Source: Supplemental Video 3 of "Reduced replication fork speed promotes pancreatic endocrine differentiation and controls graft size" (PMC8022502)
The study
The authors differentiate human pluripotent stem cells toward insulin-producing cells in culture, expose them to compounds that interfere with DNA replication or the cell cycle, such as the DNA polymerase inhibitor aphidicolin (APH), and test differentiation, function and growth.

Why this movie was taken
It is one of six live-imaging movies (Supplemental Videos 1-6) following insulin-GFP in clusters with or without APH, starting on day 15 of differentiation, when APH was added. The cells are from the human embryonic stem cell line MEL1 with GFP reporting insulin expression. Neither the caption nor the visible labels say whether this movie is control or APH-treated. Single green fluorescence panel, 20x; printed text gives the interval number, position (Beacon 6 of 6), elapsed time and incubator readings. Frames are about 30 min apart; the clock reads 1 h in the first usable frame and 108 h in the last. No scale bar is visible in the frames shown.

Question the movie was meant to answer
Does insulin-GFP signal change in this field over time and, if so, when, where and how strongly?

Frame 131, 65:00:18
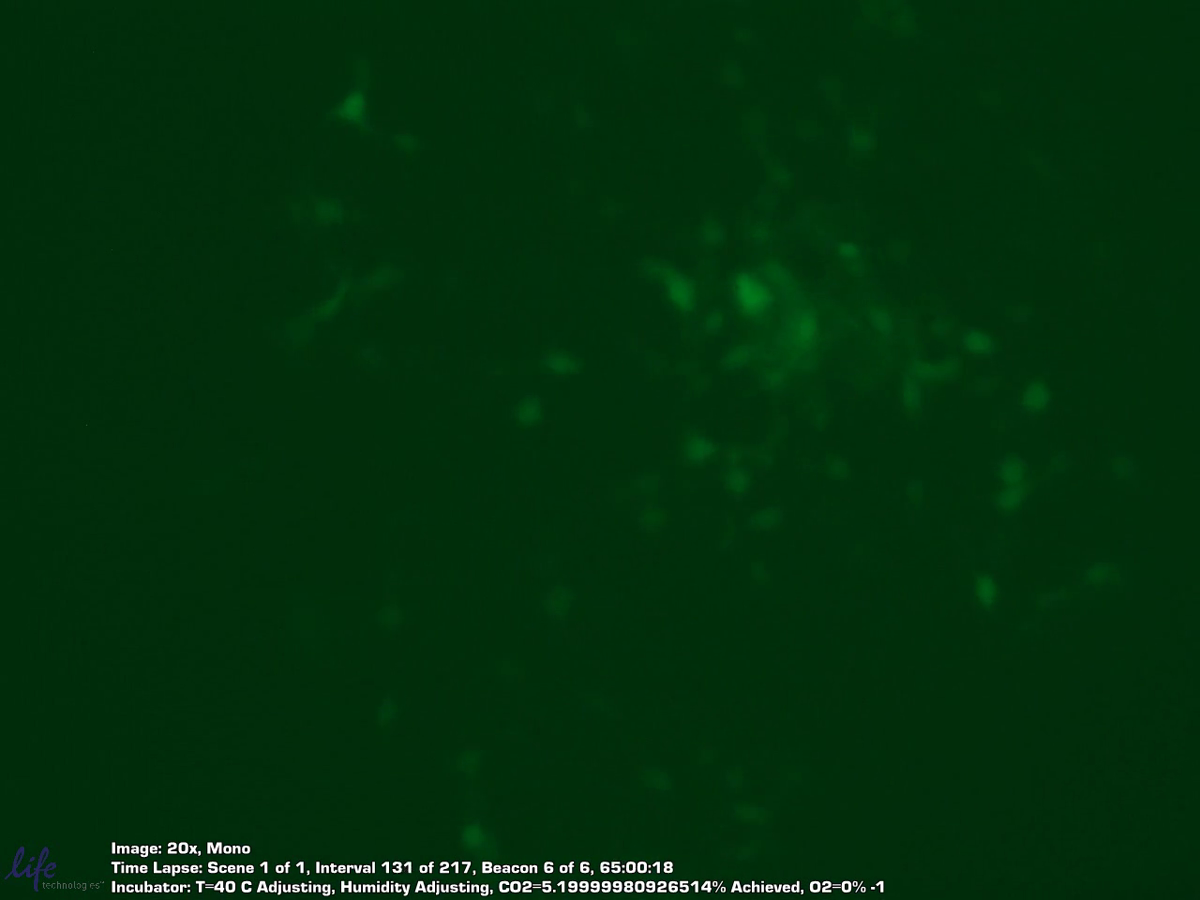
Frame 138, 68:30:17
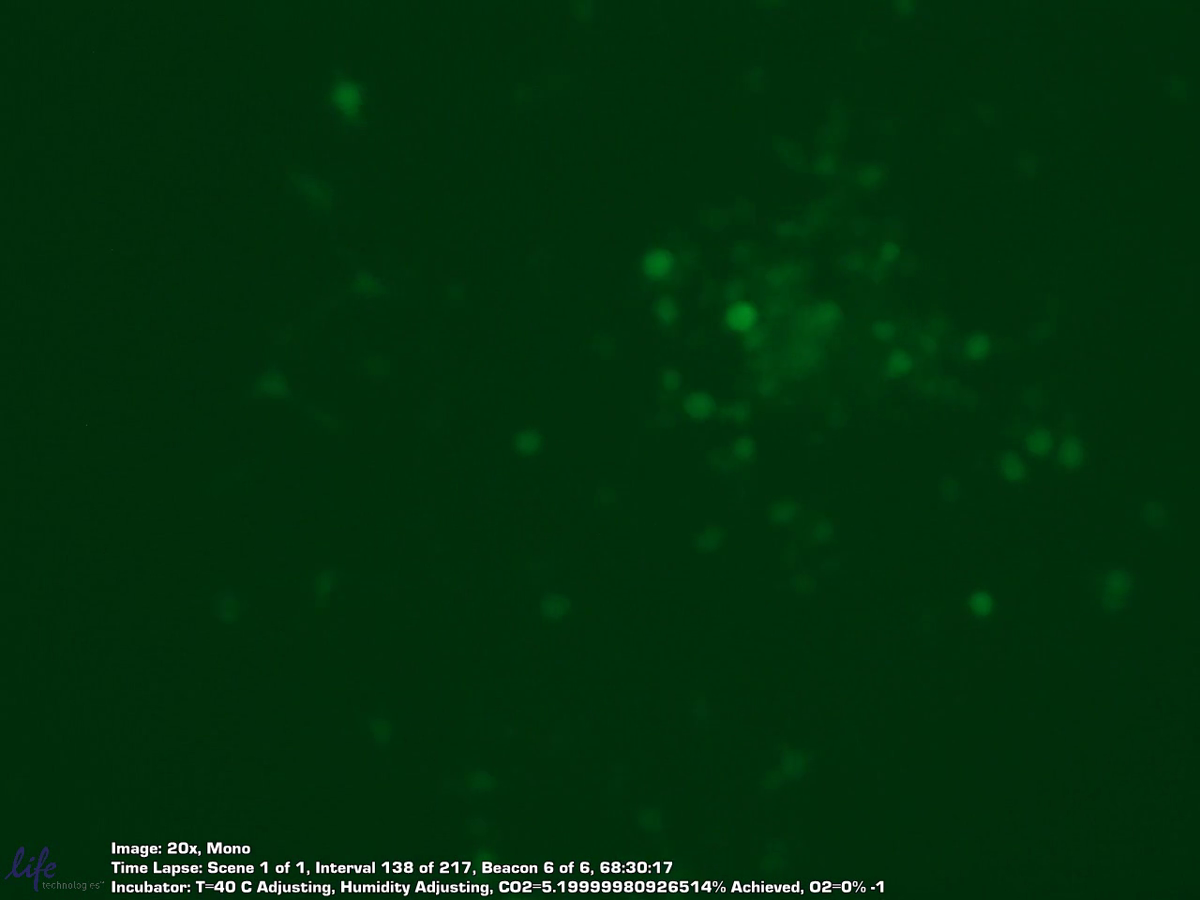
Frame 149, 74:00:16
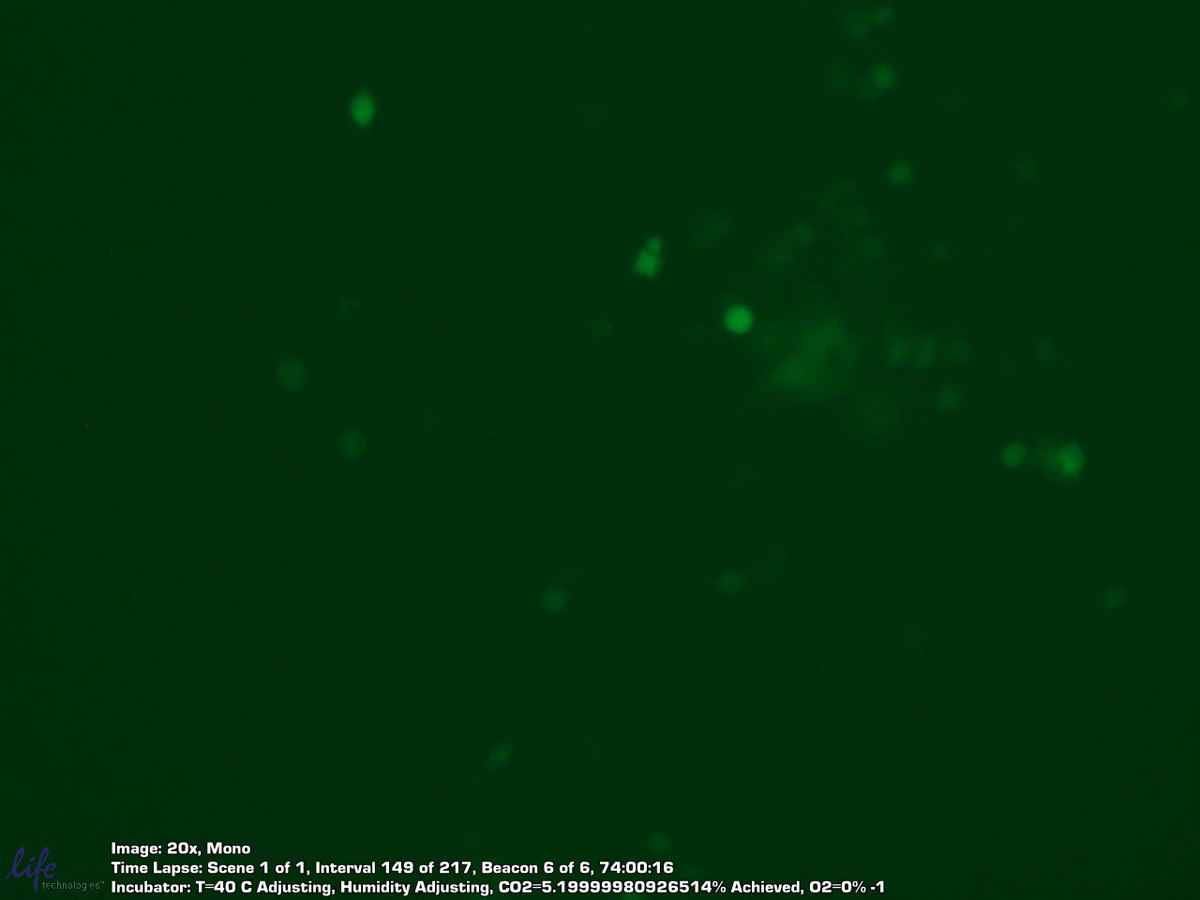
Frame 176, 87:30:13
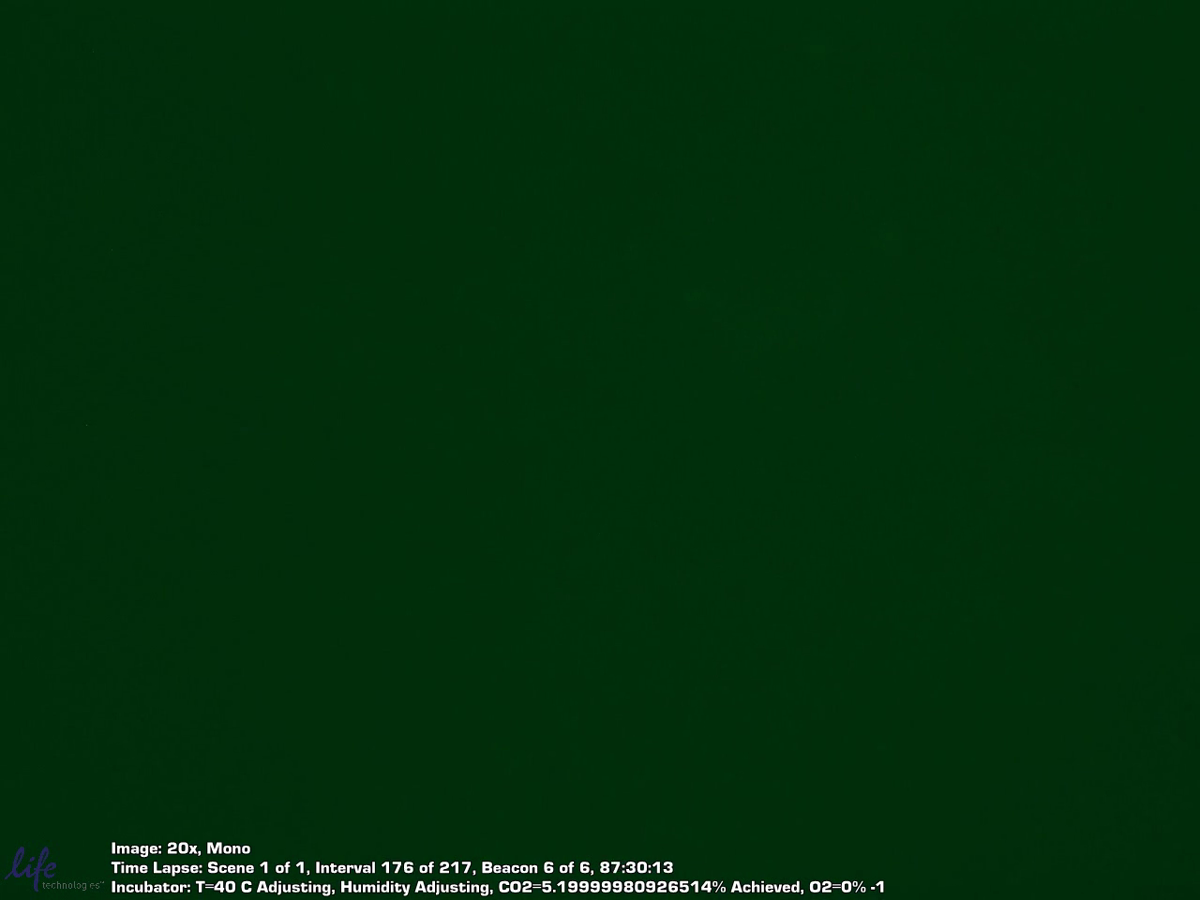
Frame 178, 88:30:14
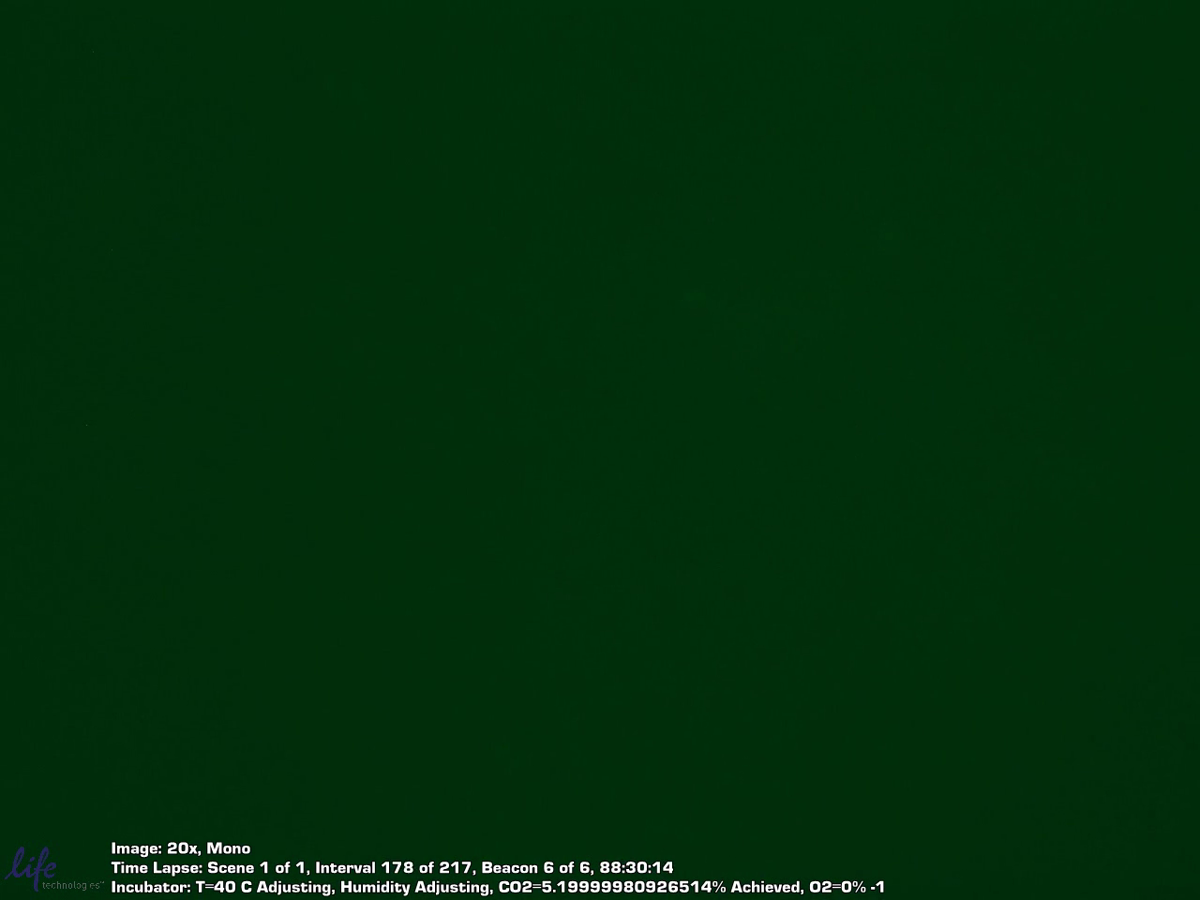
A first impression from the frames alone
Insulin-GFP cells swell slowly with the reporter retained, then lose nearly all of it within one frame interval. Seen: by the notes' measurements the disc widens about 1.4-fold between 78 and 82 h, keeps about 90% of its GFP and a sharp edge, then vanishes between 82 and 82.5 h; the upper left cell widens similarly and vanishes between 80 and 80.5 h. The contact sheets show both larger and the upper left cell flatter at 80 h. Inference: if the cells are spheres, 1.4-fold in width means about 2.7-fold in volume, so water enters for hours while the membrane still holds a protein the size of GFP, and a separate rupture step follows. This fits a lytic, oncosis-like death better than apoptotic shrinkage. The last cell at lower right goes without visible swelling, so two routes, or a missed fast swelling, are possible. The background mentions only effects on replication and differentiation, not lytic death of insulin-expressing cells.

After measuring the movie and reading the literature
Some dying insulin-GFP cells widen, then suddenly empty
As GFP fades from every field late in these movies, a minority of isolated insulin-GFP cells (8 of 44) widen while keeping most of their GFP and then lose nearly all of it within one 30-minute frame, which looks like bursting in a failing culture.

What cannot be tested comes first. These are single-plane green movies at 30-minute intervals, without brightfield, z-stack or dye. Volume, rupture and the death route are inferences.

The observation itself is real. In the main movie the bright disc is steady at about 25 px until 78 h, becomes two-lobed at 79-79.5 h, rounds up, and reaches 34.7 px at 82 h. It still holds 89% of its GFP, and half an hour later 3.5% remains. The upper left cell widens from 25.7 to 35.1 px in a single interval with 72-78% of its GFP, then empties. 'Slowly' is right for the disc only. The lower right cell shrinks slightly and vanishes without swelling. Blurring the earlier images to the same width would double the observed edge width, so defocus is unlikely, and nothing is saturated. Flattening at constant volume is not excluded.

The pattern recurs, but in a minority. Of 44 isolated clean losses in six movies, 14 were at least 1.2-fold wider in the last frame and 8 of these kept at least 60% of their GFP. Those 8 include the two named cells and 6 cells in four of the five other movies; the fifth had only two usable tracks. Thirty of 44 did not swell, at least at this sampling. With one earlier control point per long track, swelling before loss is 6 of 17 against 2 of 17, which is not significant. The lower pooled background of 3% reuses the same cells.

The likeliest reading for these 8 cells is osmotic swelling followed by membrane opening. Whether this was primary oncosis or late lysis after apoptosis is unknown. The setting is probably a failing imaging culture: all six fields brighten, peak around frames 125-150 and go nearly dark by frame 200. The supplement describes three days in the chamber, whereas the clock runs to 108 h and the decline starts around 70 h. In other cultures of the study, day-20 flow plots show 58-64% C-peptide-positive cells with TUNEL near zero. The cause of failure is untested, and the videos are not labelled by treatment.

The paper uses the videos for GFP onset and brightness; the passages and figures examined do not mention the late loss. The sequence is familiar: PMC6294780 shows swelling before sudden protein permeability, and PMC5253725 uses loss of soluble fluorescent protein to mark necrosis. Only the cell type and setting are new. The practical point is that loss of GFP after about 70 h should not be read as loss of insulin expression alone.

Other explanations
1. Flattening at constant volume, then detachment or lysis: about 15%. For: a wide-field integral and falling centre brightness are equally expected. Against: sphere fits only slightly better than a disc (cost 31 v 36 at f163), weak.
2. Defocus or axial drift: about 4%. Against: edge and neighbour controls; the blur was Gaussian, not the true defocus pattern.
3. Floating away intact: about 8%. For: loss in one interval, no residue. Against: no bright copy in the field; out of focus or outside the field was not searchable.
4. Bleaching, acid quenching or reporter switch-off: under 3% for the one-frame step in single cells; acid quenching after membrane opening cannot be excluded.
Upstream route (within the main explanation): apoptosis followed by secondary lysis 30-40%, not testable. For: rounding and lobes precede swelling; lower right cell shrinks with a side lobe. PMC5253725 puts the shift at 45 min to 3 h after caspase activation.
Aphidicolin effect: not testable cell by cell, since videos are unlabelled; collapse in all six fields argues against.

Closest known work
Nearest: PMC6294780 (opened): pyroptotic macrophages gain up to 30-50% volume over about 13 min, then suddenly rupture and become permeable to proteins. Same order; differs in cell type, trigger, speed and size.
PMC5253725 (opened): sudden loss of a soluble fluorescent probe, with enlarged cells, used to identify primary and secondary necrosis live. Same readout; cancer cells and drugs.
PMC10657445 (opened): swelling triggers NINJ1 oligomerization; mechanism not testable here.
Not opened: PMC7835517, PMC11393741 (swelling death reviews), PMC5568442 (islet necrosis and oxygen).
Left as new: only the case, i.e. live insulin-GFP stem-cell-derived cells in a late imaging culture; not found in checks.

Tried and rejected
Defocus by synthetic blur (edge too wide); saturation (maximum 145); fixed-threshold width (replaced by half-maximum); field dimming (median 45-47); bright copy elsewhere (none). A universal swelling rule: rejected, 30 of 44 not swollen. Statistical enrichment per track: not shown (6/17 v 2/17, p=0.22); the pooled 3.1% control is pseudo-replicated. Checks failed in part or whole (script errors) and were rerun. One track in the blur test ('6') used a wrong position and is ignored. Automatic tracks select isolated cells and were not hand-validated one by one; a picture sheet of the 14 was inspected, two are blocky from compression and one was mostly off the sheet.

